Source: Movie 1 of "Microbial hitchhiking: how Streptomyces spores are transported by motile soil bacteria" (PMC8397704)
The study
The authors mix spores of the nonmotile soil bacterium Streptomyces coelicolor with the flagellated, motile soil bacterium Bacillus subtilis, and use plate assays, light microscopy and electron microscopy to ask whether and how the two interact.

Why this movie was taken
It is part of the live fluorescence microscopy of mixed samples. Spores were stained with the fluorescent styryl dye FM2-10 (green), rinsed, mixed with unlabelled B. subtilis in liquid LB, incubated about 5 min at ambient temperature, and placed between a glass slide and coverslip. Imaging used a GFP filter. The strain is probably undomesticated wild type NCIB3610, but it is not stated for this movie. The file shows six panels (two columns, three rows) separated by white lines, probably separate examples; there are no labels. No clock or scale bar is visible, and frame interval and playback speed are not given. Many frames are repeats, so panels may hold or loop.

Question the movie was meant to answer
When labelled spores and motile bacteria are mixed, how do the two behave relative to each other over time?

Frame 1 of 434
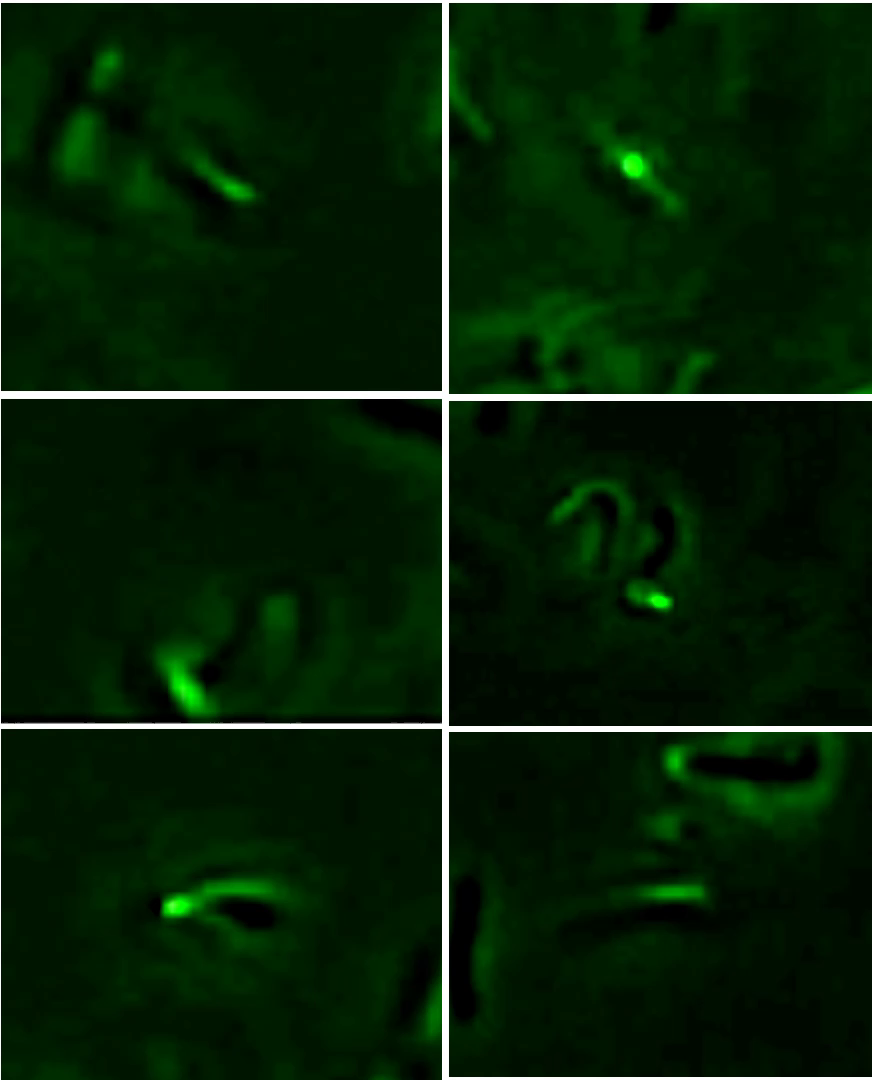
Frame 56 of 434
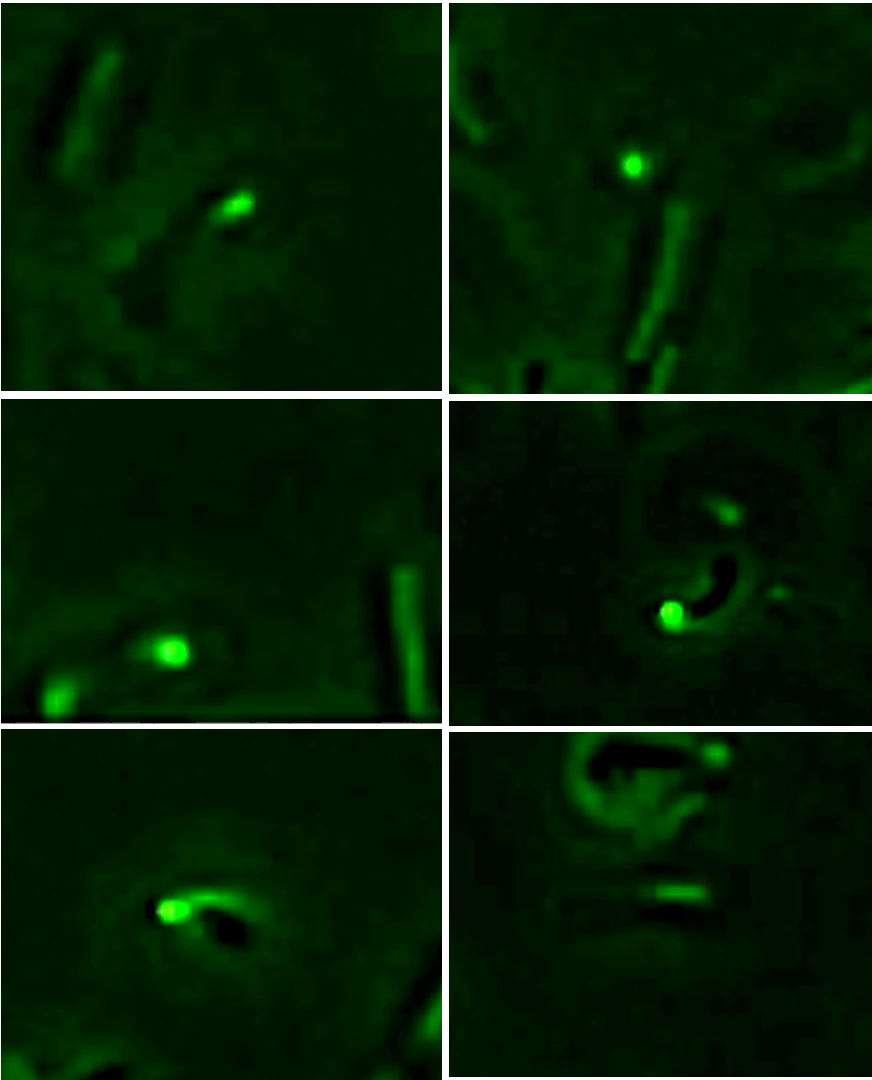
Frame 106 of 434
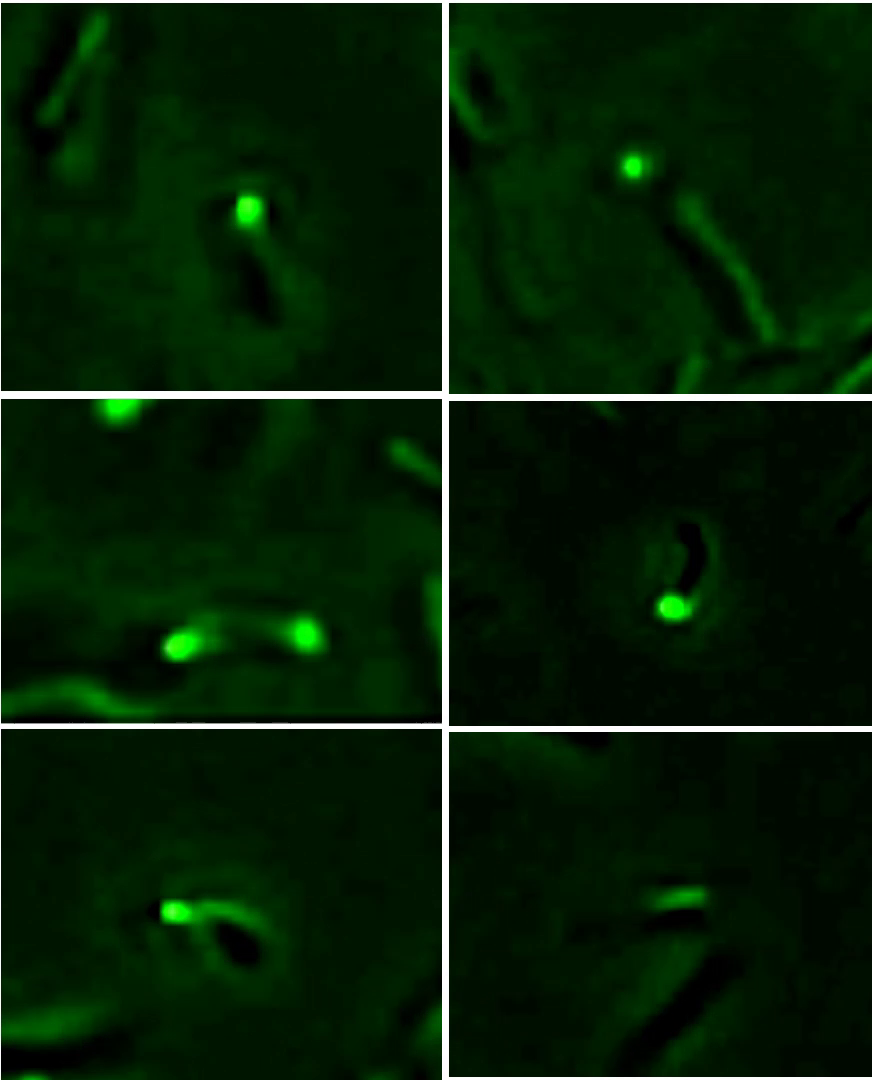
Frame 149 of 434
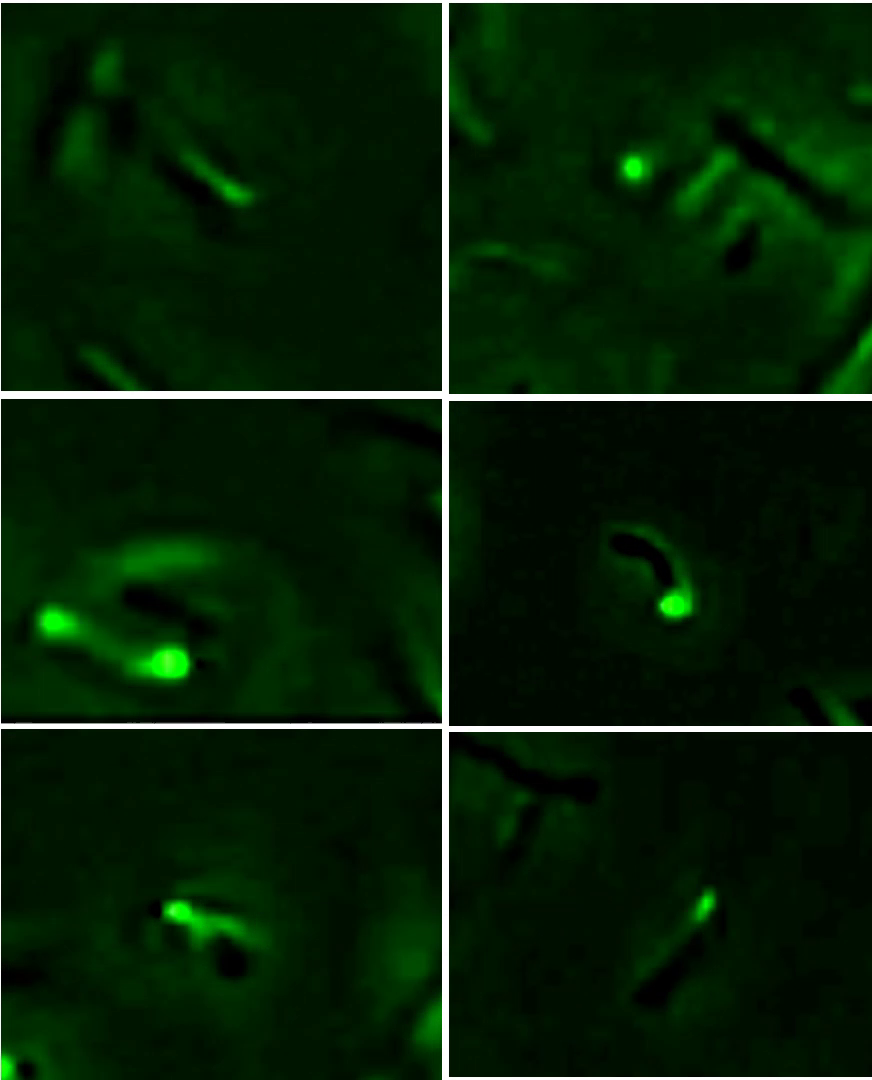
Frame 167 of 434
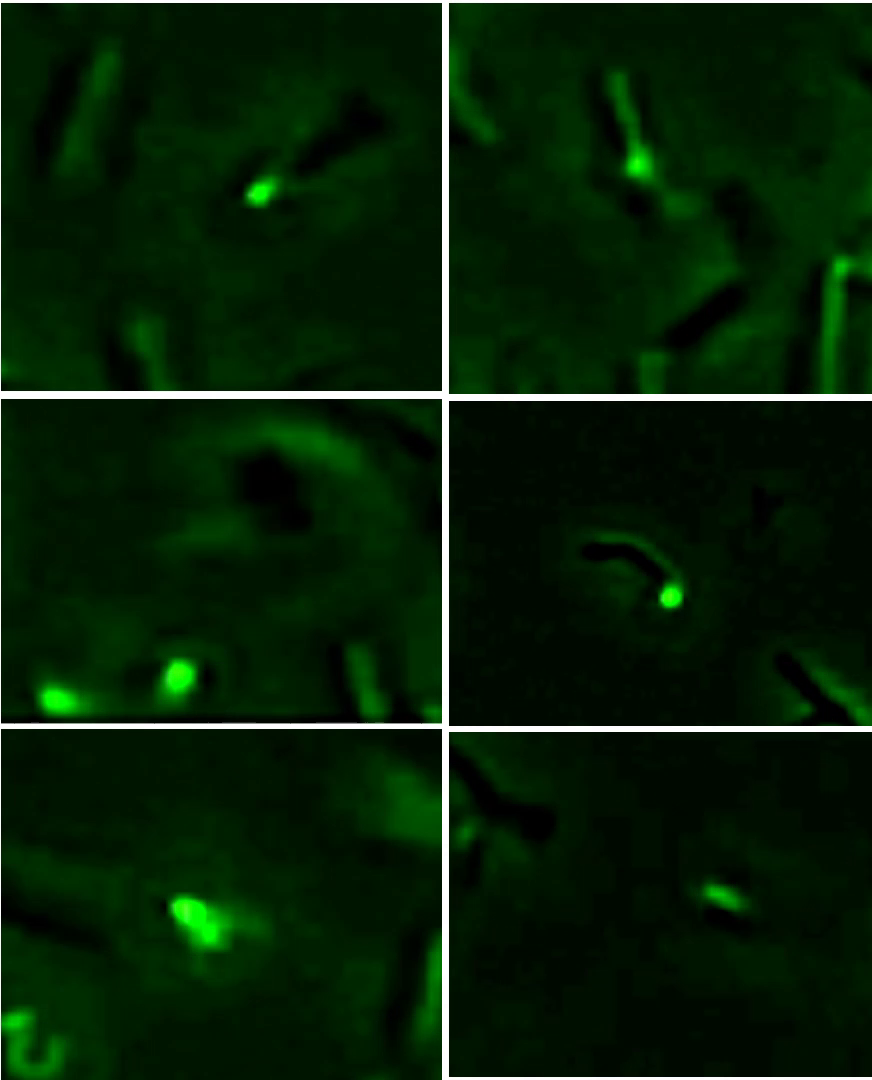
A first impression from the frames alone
One rod bridges two spores and carries one around the other for about two turns at constant spacing. Seen: the two bright bodies keep their distance through large counterclockwise swings, and a faint cell body bridges them in frames 38, 99-112 and 228-236. Inference: one cell is probably loaded at both poles, so both poles can hold a spore and the bond survives sustained drive. It also suggests that spores and rods could link into chains. This is the strongest attachment evidence in the movie, but part of the lower arc lies outside the crop.

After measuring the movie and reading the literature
One swimming bacterium possibly holding two spores
In a single example, two bright spots joined by a thin rod keep a fixed distance while one swings around the other for about two turns, which may mean that one Bacillus cell holds a Streptomyces spore at each end, but no cell stain was used to prove it.

The decisive test, a separate cell stain, was not made by the authors, and I could not run a focus-matched control for bare poles. What follows rests on one event.

Bacillus subtilis picks up Streptomyces spores near its poles, and a cell turns around a spore that is stuck to glass. Here the question is whether one cell has a spore at both ends.

What is seen: the middle-left panel has 28 separate images in frames 1-243, then repeats. In the 21 images where both bright bodies are visible, they stay 124.6 +/- 4.7 pixels apart while the line between them turns counterclockwise from 39 to 767 degrees. About 433 degrees were seen; two lower arcs lie outside the crop and their direction is assumed. A joining line is clear in 4 of 21 images and weak in most others.

The panel is clipped, so I measured brightness in Movie S2, from which it was cropped. The carried body has a median peak of 98, the pivot 145, the background 29. It exceeds 90 in 14 of 21 images. Nine stationary rods had median maxima of 37-66, and the far ends of two other tethered rods stayed at or below 65. That favours a second spore.

Several results point the other way. In 5 of 21 images the carried body falls to 46-64, like a bare rod. It is dimmer than the pivot. Two stationary rods reached 71 and 73 at their 90th percentile, and one beside the pair 118. The two tethered controls were mostly dark while this rod is bright, so focus differs. My reference spots were not proved to be spores, and some are elongated with peaks of 70-105. I therefore put two spores on one cell at about 55%, a bright bare pole at about 33%, and two cells or a tangle at about 12%.

The wider claims are not supported. Movie S2 runs on for 22 images: a dark bent rod lies on the pair and moves round with it, and the carried body is not recognisable beside the pivot after about image 33. It may have detached, blurred or left the field. Chains, frequency, flagellar attachment and the source of the drive are untested here.

The source paper already reports polar attachment, with 77% of spores within 1 um of a pole, and rotation around a stationary spore. Figure 3 shows spores at one end of each rod. I found no mention of double loading, but Fig. S5A could not be seen. What is left as new is one probable, unproven case of a second spore at the other pole, which is expected if attachment is polar.

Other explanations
1. One spore at the pivot and a bright bare pole at the far end (lensing, tilt or transferred dye): about 33%. For: rods change from dark to bright with focus; 5 of 21 images lie in the bare-rod range; some elongated objects reach 70-105. Against: 14 of 21 images exceed 90; two other far ends never exceed 65; the body is compact, about 3 x 4 px. No focus-matched control.
2. Two cells end to end, each with a spore: about 8%. For: cells in this field occur in joined or bent pairs, and a dark bent rod lies on the pair from image 22. Against: one smooth curve about 16 px long. Not excluded.
3. Two spores linked by a flagellar tangle or debris: about 4%. For: the paper shows spores clumped in flagella (Fig. 3D). Against: constant spacing and net one-way turning.
4. Loop or splice artefact: excluded for frames 1-243, since the same sequence is in Movie S2. Frames 244-434 are only repeats.

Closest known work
Nearest opened: PMC8397704 (the source), which already reports polar attachment and cells rotating around a stationary spore. Left as new: possible holding of a second spore at the other pole, in 1 event. PMC9849799 (opened at keyword passages): S. aureus carried by P. aeruginosa through wall teichoic acid and LPS; same class of carriage, no two-pole loading found in the passages. Abstracts only, not opened: PMC10434198 (Capnocytophaga swarms carrying phage and non-motile microbes), PMC6023875 and PMC5604384 (bacteria-driven microswimmers with attached cargo). The source text cites Aspergillus fumigatus spores interacting with flagella of motile bacteria (its ref. 14); I did not open that paper. Searches matched titles and abstracts only, so double loading described inside a text or movie could be missed.

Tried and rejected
Panel brightness: rejected because clipped; Movie S2 used instead. Hidden lower arc: not recoverable, the pair is at the field edge. Drift: six still spots moved 0.06-0.48 px in x and 0.34-0.55 px in y (sd), so drift does not cause the turning. The pivot wandered more (sd about 0.9 and 1.6 original px), so it is not shown to be rigidly fixed. Red and blue values: uninformative, they track brightness. Top-left control: mislocated (pivot value 35), dropped. Counts of 0, 1 or 2 spores per rod: not done. Chains of rods and spores: no evidence. Lasting bond: not supported; in the later Movie S2 images the carried body is followed by eye only to about image 33 and is not recognisable beside the pivot through image 49, with an isolated spot at image 40.

